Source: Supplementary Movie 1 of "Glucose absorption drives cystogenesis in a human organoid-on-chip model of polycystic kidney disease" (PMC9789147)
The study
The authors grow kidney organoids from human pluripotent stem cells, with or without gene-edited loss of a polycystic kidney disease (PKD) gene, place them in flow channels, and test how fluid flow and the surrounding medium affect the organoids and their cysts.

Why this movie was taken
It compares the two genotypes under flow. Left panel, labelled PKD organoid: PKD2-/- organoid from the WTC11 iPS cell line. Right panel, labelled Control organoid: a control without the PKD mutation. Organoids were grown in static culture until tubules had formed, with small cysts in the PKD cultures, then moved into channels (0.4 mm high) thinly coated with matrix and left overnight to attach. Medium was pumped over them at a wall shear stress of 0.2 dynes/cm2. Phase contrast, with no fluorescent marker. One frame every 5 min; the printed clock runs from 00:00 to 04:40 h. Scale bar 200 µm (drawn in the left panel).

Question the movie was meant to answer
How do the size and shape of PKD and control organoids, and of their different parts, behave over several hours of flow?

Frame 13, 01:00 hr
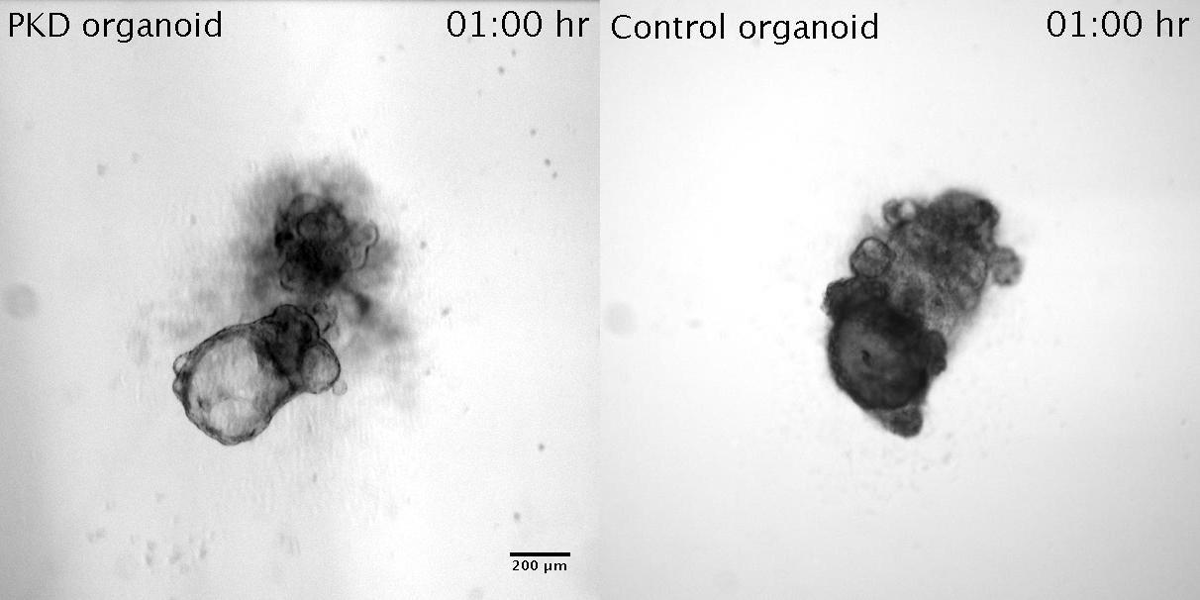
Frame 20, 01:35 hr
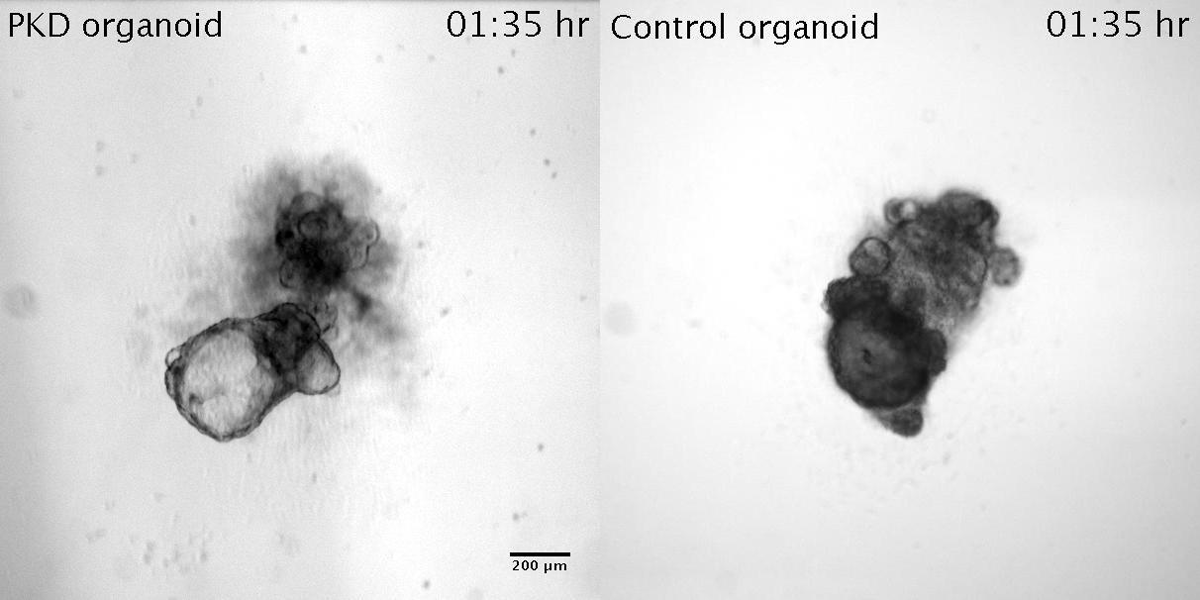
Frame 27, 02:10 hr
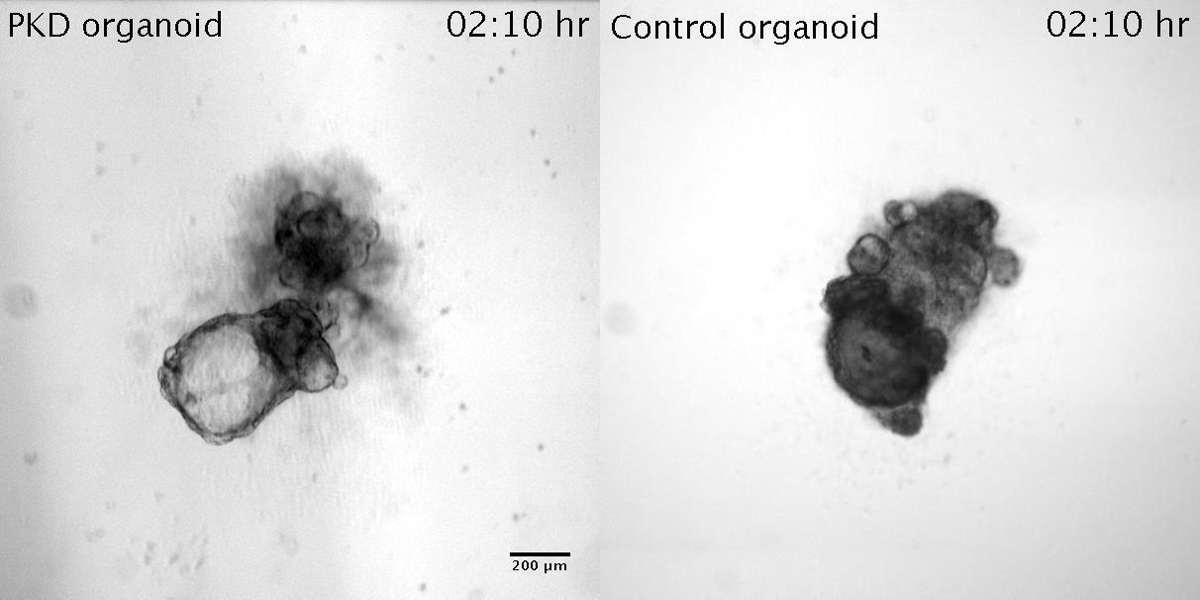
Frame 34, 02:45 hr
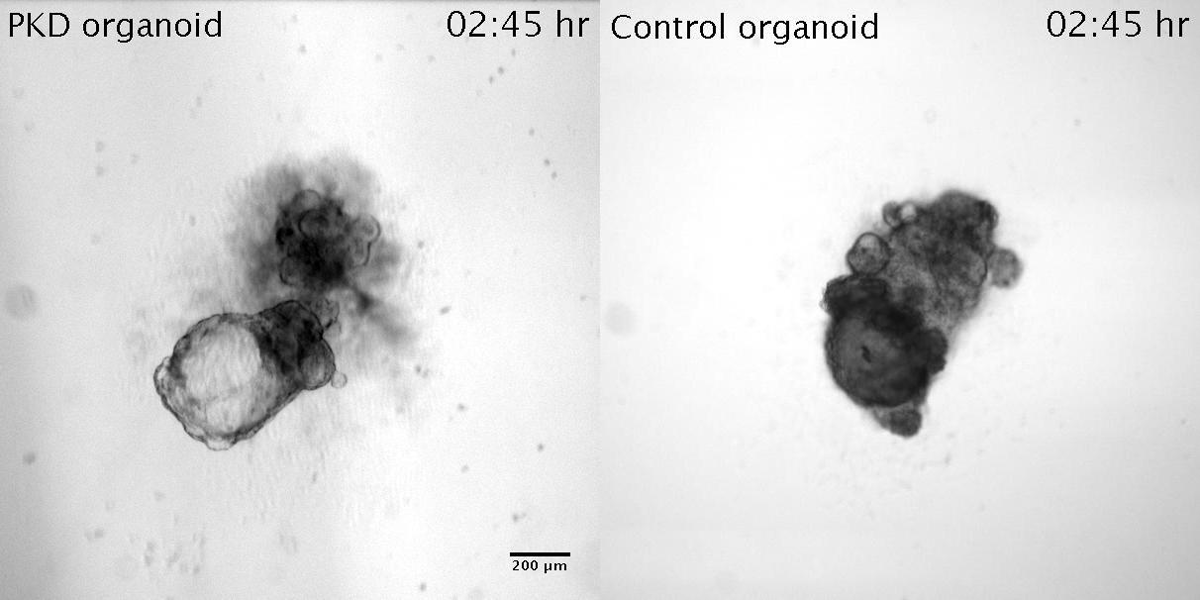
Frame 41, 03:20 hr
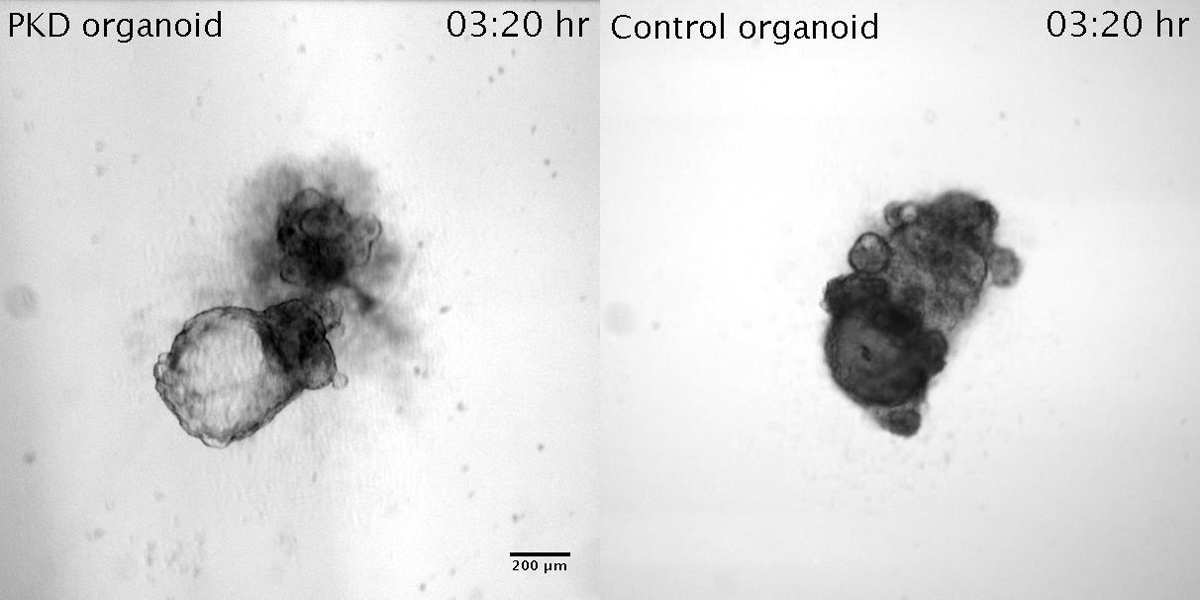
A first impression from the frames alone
The two ends of the cyst extend in turn, not together. Seen: the lobe end moves outward until about 01:10 while the free end is nearly still. From about 01:20 to 02:30 the free end advances by roughly 50-60 µm while the lobe stalls and then retracts by about 20-25 µm. From about 03:20 the free end is almost fixed and the lobe creeps outward again by roughly 35 µm. Positions are approximate readings from the contact sheets. Simple inflation of one sac around a fixed base would not predict this alternation. Inference: the holding point may switch between ends, fluid may redistribute between partly connected lumens, or the cyst may slowly rock with flow. The notes describe each step but not the alternation as one pattern.

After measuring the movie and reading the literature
Cyst ends advance in turn under flow
In one swelling kidney-organoid cyst, one end moved out, then the other, then the first again, while a small side bulge filled and sank back and the whole cyst shifted slightly; why is untested.

No lumen dye, 3D image or attachment marker exists for this movie, so cause is untested; and the best available repeat does not reproduce the alternation cleanly.

What is seen, in 1 of 1 PKD cyst here: with the floor still, the lobe end moved out about 35 µm by 01:10 while the free end moved about 7; the free end then advanced 44-50 µm by 02:30 while the lobe tip fell back 15-18; after 03:20 the lobe end moved out 32-35 µm with the free end almost still. These steps are more than ten times the tracking residual. The reader's positions were right, with the retraction slightly overestimated. The coupling is statistically weak: r = -0.69, p = 0.058, from only two switches.

The steps are different events. Relative to its notch, the lobe bulges to about 55 µm, sinks to about 20 by 02:45, and does not truly extend again. The late creep is mostly neck and lobe moving out together. The first switch is mostly a shift of the whole cyst: in frames 15-23 length grows 7 µm while the centre moves 15, with a few degrees of tilt that later reverses. The main chamber enlarges throughout, 63.8 to 104.4 thousand µm2 in the measured sector.

I infer a soft side lobe that yields first and later empties, folds in or turns out of focus, on a slightly rocking cyst. Fluid shuttling as driver is not supported: main-chamber growth was as fast before lobe collapse (14.6 thousand µm2/h) as during it (15.5). Anchor switching is possible but unseen.

Repeats: the second flow cyst (Movie 4) has a lobe that lengthens, shortens and lengthens, but its lobe and lower end moved together at first (r = +0.95) and oppositely only after an air bubble appeared (r = -0.90); overall r = +0.17. The static Movie 3 cyst shows positive correlation between sectors, yet some late local retraction. Flow dependence and genotype dependence are therefore not claimed.

The source paper reports whole-cyst 'breath-like' changes and plots area; its Figs 1, 2, 3, 5 and supplement do not show local or alternating motion. Among papers opened, zebrafish side-sac cycles and volume-dependent organoid buds are the nearest in kind. This is a real but ordinary local variant, shown cleanly in one cyst.

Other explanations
A. Fluid shuttling between partly connected lumens (about 15%). For: lobe collapse (frames 23-31) coincides with a 26 µm free-end advance. Against: main-sector growth was already 14.6 x10^3 µm2/h in frames 15-23, when the lobe was still full, and 15.5 during its collapse; growth rate against protrusion rate gives r = -0.35, p = 0.35. My rough sphere estimate (pictures in a check, areas) puts the lobe near 1.8x10^6 µm3 at most against a main-chamber gain of about 6-7x10^6 in frames 15-31: a minority contribution.
B. Pure rigid rocking or sliding in flow (about 15%). For: frames 15-23 are mostly common motion; upper and lower walls move oppositely (sector r = -0.74, p = 0.034), as a sideways shift would give. Against: length grows 42.5, 6.7, 19.2, 5.0, 31.7 µm in successive phases, so rigid motion cannot be all. Referencing to dense tissue leaves r = -0.68 but does not remove rotation of the cyst on that tissue.
C. Anchor switching between ends (about 8%). For: the free end stops near frame 33 while growth continues. Against: no attachment or release is visible; dense tissue moves steadily.
D. Pump or medium fluctuation shared between runs (about 2%). Movie 4's lobe has a similar time course (velocity r 0.35-0.69 at zero lag; 0.75 at best lag), but lag search, unknown run identity and the bubble make this weak.
E. Stage drift: excluded. Frames 1-3 show settling and were left out.

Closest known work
Nearest: PMC9789147 (source, opened in passages): same cyst, same flow; whole-cyst 'breath-like' area changes. Left as new: motion differs between parts of one cyst whose measured main-chamber area keeps rising.
PMC6008045 (opened in passages): zebrafish endolymphatic sac, a side sac filled from a connected cavity that then deflates, mean period 1.6 h. Same: side chamber filling and emptying within hours. Differs: live animal, dye-shown flow, specialised relief valve; neither flow path nor valve is shown here.
PMC11999871 (opened in passages): intestinal organoid crypts bulged or budded according to lumen-volume history. Same: bud shape follows lumen volume. Differs: tissue, imposed inflation and deflation, no two-end alternation.
PMC8445475 (abstract only): theory of hydraulic exchange and coarsening among lumens; differs in scale (micrometre cavities).
PMC12238380 (abstract only): lumen nucleation and fusion in MDCK, pancreatic and epiblast cultures.

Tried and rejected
Went against the reading: Movie 4 ends moved together before the bubble (r = +0.95) and r = +0.17 overall; its right wall against lower end gives r = -0.74, p = 0.072. Movie 1 floor-frame p = 0.058; long windows p 0.07-0.30. Shuttling test not significant (r = -0.35, p = 0.35). Static Movie 3 shows local retraction too (lower sector 83 to 47 µm; up to 37 µm), and inward/outward wall paths overlap too much to claim flow dependence (0.15 static; 0.28, 0.32 flow; one to two cysts).
Failed methods: thresholding of the whole complex merged with tissue shadow; floor-cell patch tracking (match 0.36), so drift rests on; enclosed clear-lobe counting worked only at frames 15-27 (300, 343, 358, 231 px); Movie 5 edge tracking jumped between edges, so its r values are discarded. The bead was not used as lobe tip because it slides round the lobe.

